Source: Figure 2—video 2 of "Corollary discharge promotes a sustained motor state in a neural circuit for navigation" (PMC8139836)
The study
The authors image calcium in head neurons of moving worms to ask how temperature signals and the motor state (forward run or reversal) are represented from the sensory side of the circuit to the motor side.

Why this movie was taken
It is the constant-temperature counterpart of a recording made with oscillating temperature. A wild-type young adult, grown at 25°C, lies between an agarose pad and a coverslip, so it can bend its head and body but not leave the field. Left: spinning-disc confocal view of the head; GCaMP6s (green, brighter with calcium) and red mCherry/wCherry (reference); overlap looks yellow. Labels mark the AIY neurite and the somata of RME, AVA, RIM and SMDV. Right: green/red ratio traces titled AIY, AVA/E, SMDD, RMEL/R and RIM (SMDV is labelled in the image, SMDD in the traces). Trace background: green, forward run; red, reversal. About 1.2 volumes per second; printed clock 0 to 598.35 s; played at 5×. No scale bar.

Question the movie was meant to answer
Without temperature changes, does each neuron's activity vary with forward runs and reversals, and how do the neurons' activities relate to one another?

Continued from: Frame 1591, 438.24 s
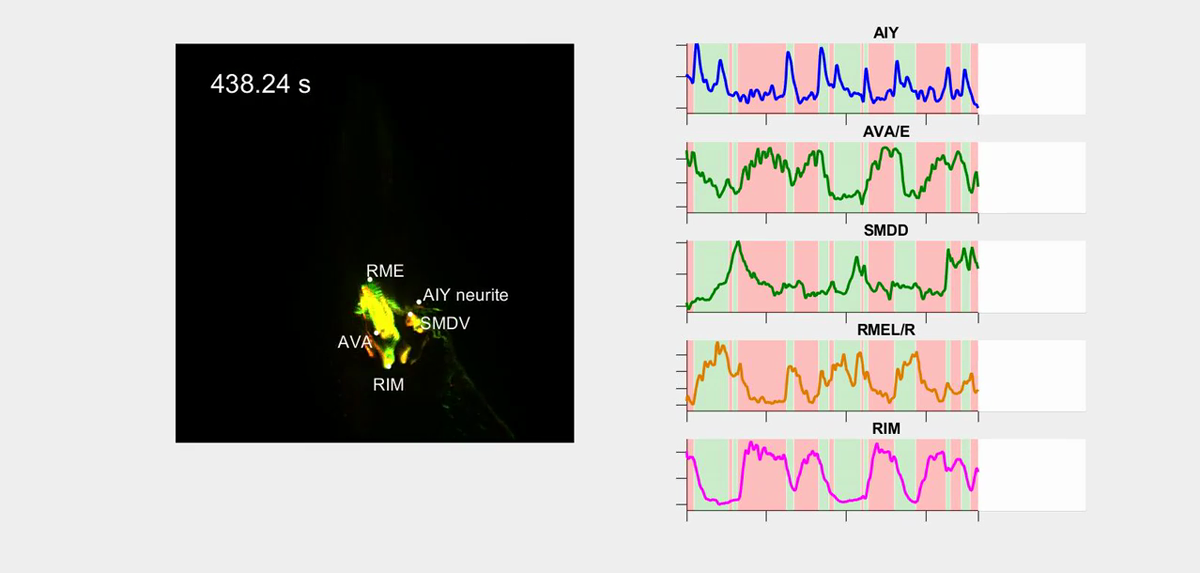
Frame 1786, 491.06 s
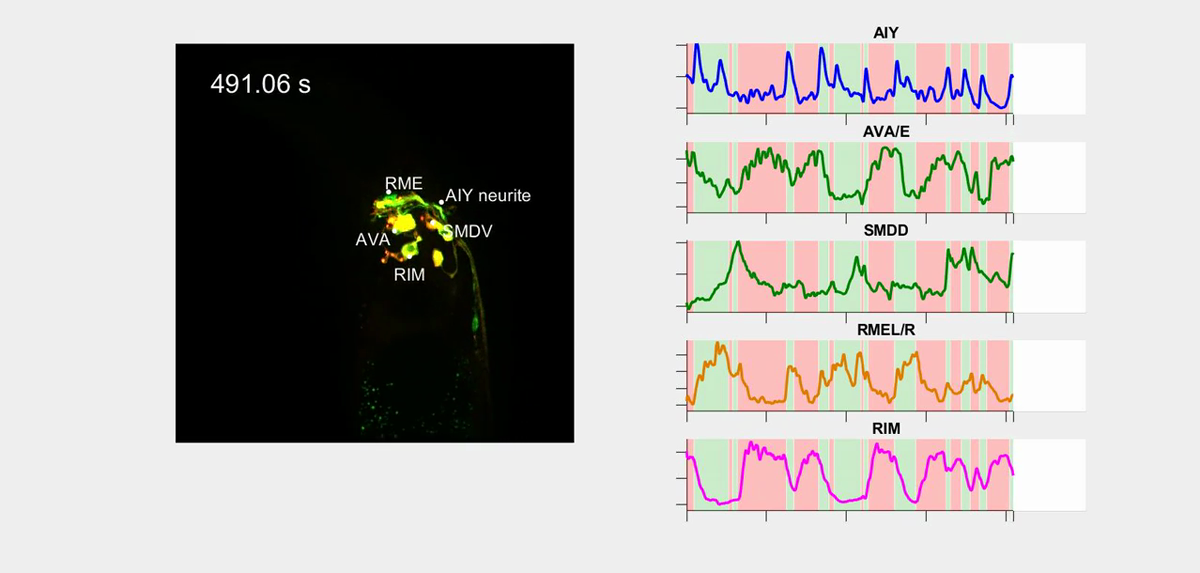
The network runs briefly from about 441 to 452 s, reverses for some 33 s, then switches to a run near 486 s. AVA/E and RIM separate again. AVA/E completes its second fall to near its floor during the brief run, while RIM dips only partway. RIM is already climbing by 452 s, with AVA/E still near its floor; AVA/E then jumps from about 454 s and catches up within several seconds. RIM's lead is only a few seconds, but it again suggests inputs besides AVA/AVE. At the latest switch RIM starts to fall while AVA/E stays high.

AIY peaks in the brief run, sinks to its floor through the reversal and surges at the new switch, starting a few seconds before run shading appears. RMEL/R follows a similar, weaker pattern, with only a slight upturn so far.

SMDD declines through most of the reversal, with one bump near 465 s, then jumps at run onset as near 390 s. Both jumps coincide with the head swinging into a dorsal bend, so bending explains them better than run onset itself.

Cord neurites gain GCaMP6s signal near 463 s as AVA/E rises, but fade in both channels near 473 s mid-reversal, tracking head bend, so they remain a poor AVA/AVE readout.

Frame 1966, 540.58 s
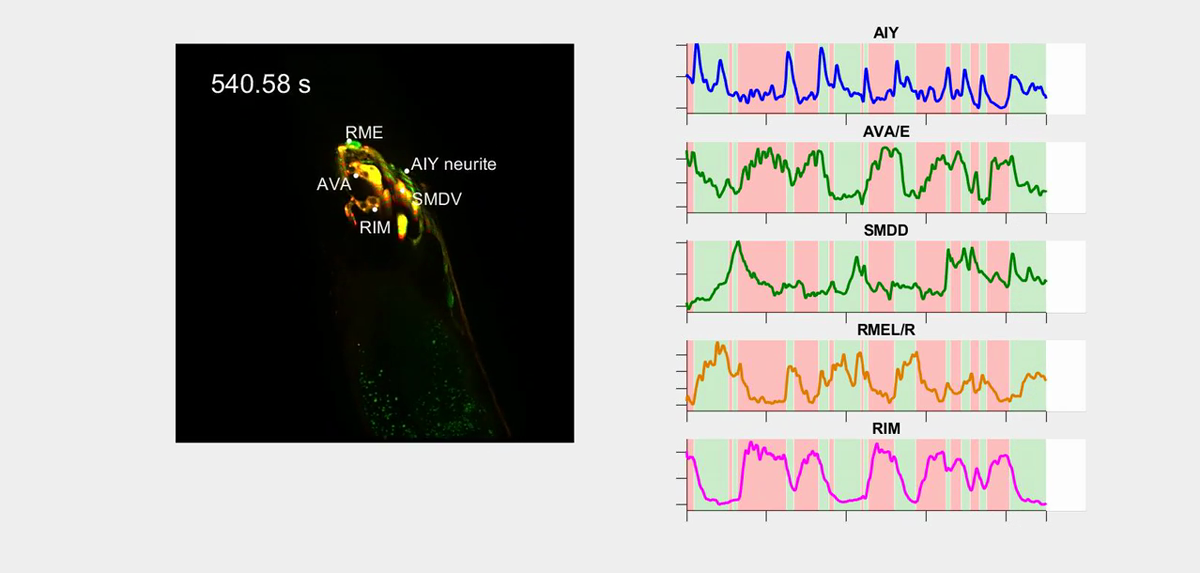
The network holds the forward state without interruption for more than 50 s, slightly longer than its first run, and the backward group shuts down fully. RIM reaches its floor by about 505 s, its soma losing most GCaMP6s signal relative to the reference by 507 s, whereas AVA/E descends in steps to a low, rippling level. This supports the idea that RIM's earlier partial dips came from runs too short for its calcium to clear. A quiet RIM may also help the run last: in other work, hyperpolarised RIM lengthens runs through its gap junctions (PMC8570696).

AIY's surge is modest but broad. It fades after about 500 s, yet stays above its preceding reversal floor with small ripples, so AIY can carry a sustained forward-related component as well as onset peaks.

RMEL/R rises only after about 501 s and levels off mid-range, as an RME soma gains GCaMP6s signal. SMDD's onset jump collapses within about 10 s as the head relaxes from its dorsal bend, and a smaller bump near 515 s accompanies a slight return. Head bending therefore remains a good explanation for SMDD here.

The head then moves fast enough to separate the channels at 540 s, but no reversal is marked and RIM remains low.

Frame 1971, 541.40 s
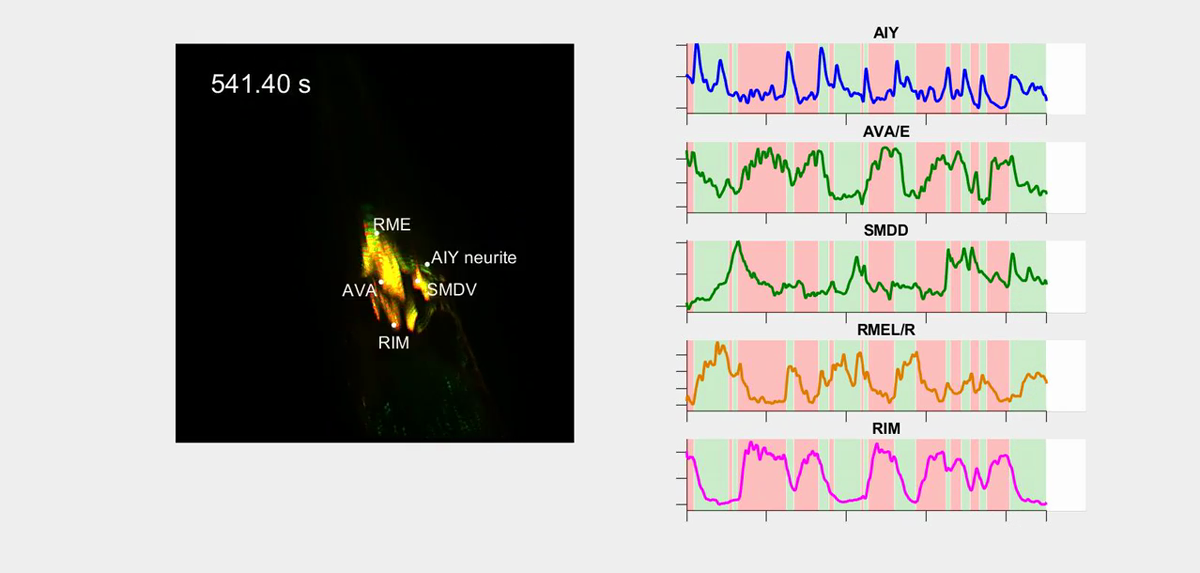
The worm pulls its head sharply back toward the tail within a single volume, probably starting the backward movement that would end its long run. The head neurons smear along the body axis and the anterior gut granules shift rearward with them, so this is not just a head bend. The channel separation at 540 s now looks like the start of this movement.

The backward group shows no matching calcium rise yet: RIM stays on its floor and AVA/E low, and the shading still marks forward run. At the similar jerk near 347 s, reversal shading and RIM's lift also came within a second or so. Command neurons may already be depolarised, with GCaMP6s too slow to report it at this sampling rate, or other inputs may have triggered the withdrawal. AIY has drifted low and RMEL/R is still mid-range. The smear makes somatic brightness and ratios in this volume unreliable, so a reversal remains an inference.

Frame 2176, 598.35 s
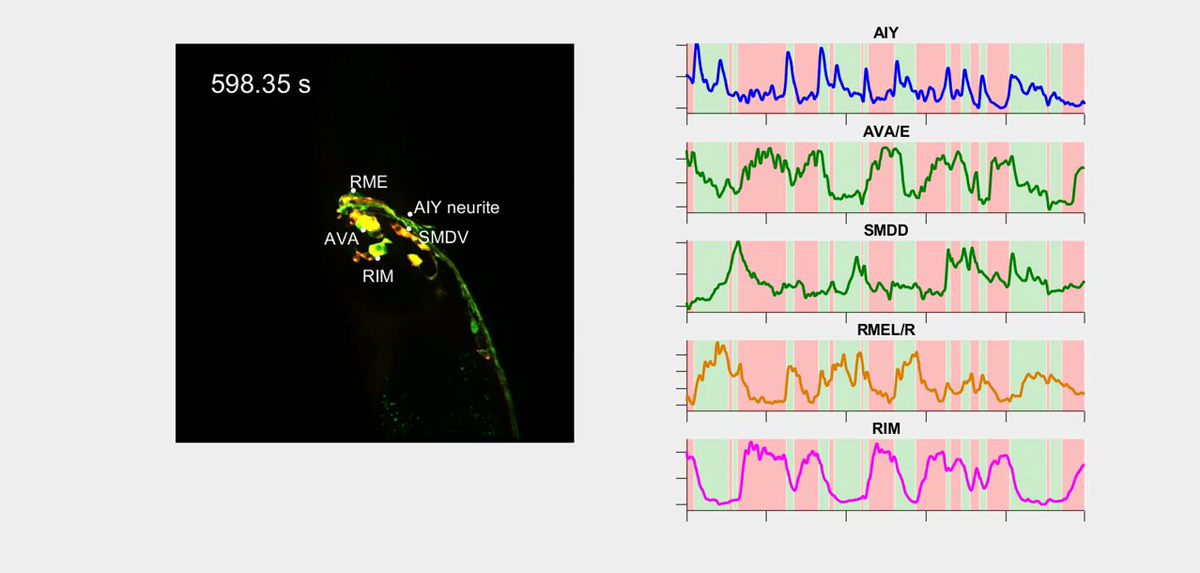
The predicted reversal is confirmed, but it lasts only a few seconds and interrupts the forward state rather than ending it. RIM stays on its floor, so even a forceful withdrawal can occur without a resolvable calcium rise in this cell. AVA/E steps down around the jerk, as SMDD does, so smearing may add to the drop; AVA/E nevertheless stays very low afterwards. The run resumes until about 566 s.

A sustained reversal then recruits RIM before AVA/E again. RIM lifts from about 570 s, and its soma clearly gains GCaMP6s signal over the reference by 580 s; AVA/E stays on its floor until about 579 s, then jumps past RIM's relative level within about 6 s as RIM keeps climbing. This is the longest RIM lead and further supports inputs to RIM beyond AVA/AVE. RIM's rise is slower than in the 80 s reversal, perhaps because its drive builds gradually.

AIY sinks to its floor and RMEL/R declines, while SMDD drifts up only slightly. Cord neurites brighten strongly only by 598 s, after AVA/E rises, but the body also bends, so their identity stays open. Motor-state activity thus continues at constant temperature, with loose coordination between neurons.

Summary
The worm's head network alternates between forward and backward states with temperature held constant, so internal dynamics or motor feedback probably drive the switches. RIM and AVA/E carry the reversal side: they are high at the start, low late in the first run (about 10-80 s, briefly interrupted near 66 s), and high through the long reversal (80-150 s), during which the head swings about every 10 s. They cycle again with later runs, for example after 198 and 313 s. Between 390 and 486 s the worm flips state often, and RIM only falls partway, probably because runs end before its calcium clears. The longest unbroken run (486-541 s) takes RIM to its floor, and the final reversal recruits it again, followed by AVA/E. RMEL/R does roughly the opposite, rising in runs and sinking in reversals. AIY adds transient peaks, within about 2-7 s of 10 of the 12 run onsets, and is mostly low during reversals. SMDD follows head posture in runs: its large peaks come with held dorsal bends.

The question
Partly answered. Without temperature changes, RIM follows reversal most consistently of the backward cells. AVA/E rises and falls with it (correlation about 0.9 across the movie) but with variable delays, and RMEL/R opposes both (about -0.8 with RIM). AIY is linked to forward state, usually at run onset, but peaks within runs too and predicts neither their length nor their success. SMDD has no consistent relation to motor state, but during runs it is high when the head bends dorsally, as known from other work (PMC6010301); the faster head swings of reversals leave little mark on it. The full traces at 598.35 s show the state relations best; 207.15 and 343.33 s show RIM's soma losing GCaMP6s signal in runs, and 491.06 s shows AIY surging at a switch while AVA/E is high. This is one confined worm, with slow sampling and no perturbation, so causality, statistical strength and the comparison with oscillating temperature remain open.

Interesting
1. RIM and AVA/E change order. AVA/E turns up about 3 s before RIM around 160 and 270 s, they rise together near 80 and 428 s, and RIM leads near 347 and 452 s and by about 9 s near 570 s. RIM probably has inputs besides AVA/AVE, such as AIB (PMC8570696). Moderately sure for the longer RIM leads, less for those of 2-3 s, since somatic calcium may lag voltage. Test: silence AVA/AVE while imaging RIM, or use faster voltage imaging.

2. Brief reversals near 66, 216, 264 and 542 s give no RIM rise, even with a forceful withdrawal at 541 s. Short and sustained reversals may use different drive, with RIM recruited for persistence; in other work RIM's transmitters lengthen reversals (PMC8570696). Sure of the missing RIM rise at this resolution; unsure of the mechanism. Test: image faster, and silence RIM's transmitter output to see whether only the long reversals shorten.

3. The circuit begins to switch a few seconds before the worm is scored as running. Near 145 s AIY and RMEL/R rise while RIM is still high; near 385 s AIY, RMEL/R and SMDD rise as RIM starts down. AIY could help end reversals, perhaps through its gap junctions with RIM, or receive an early motor-state signal. Low confidence in causation, because the lead is only a few samples. Test: briefly activate or silence AIY during reversals, and image AIY in immobilised worms and with AFD removed.

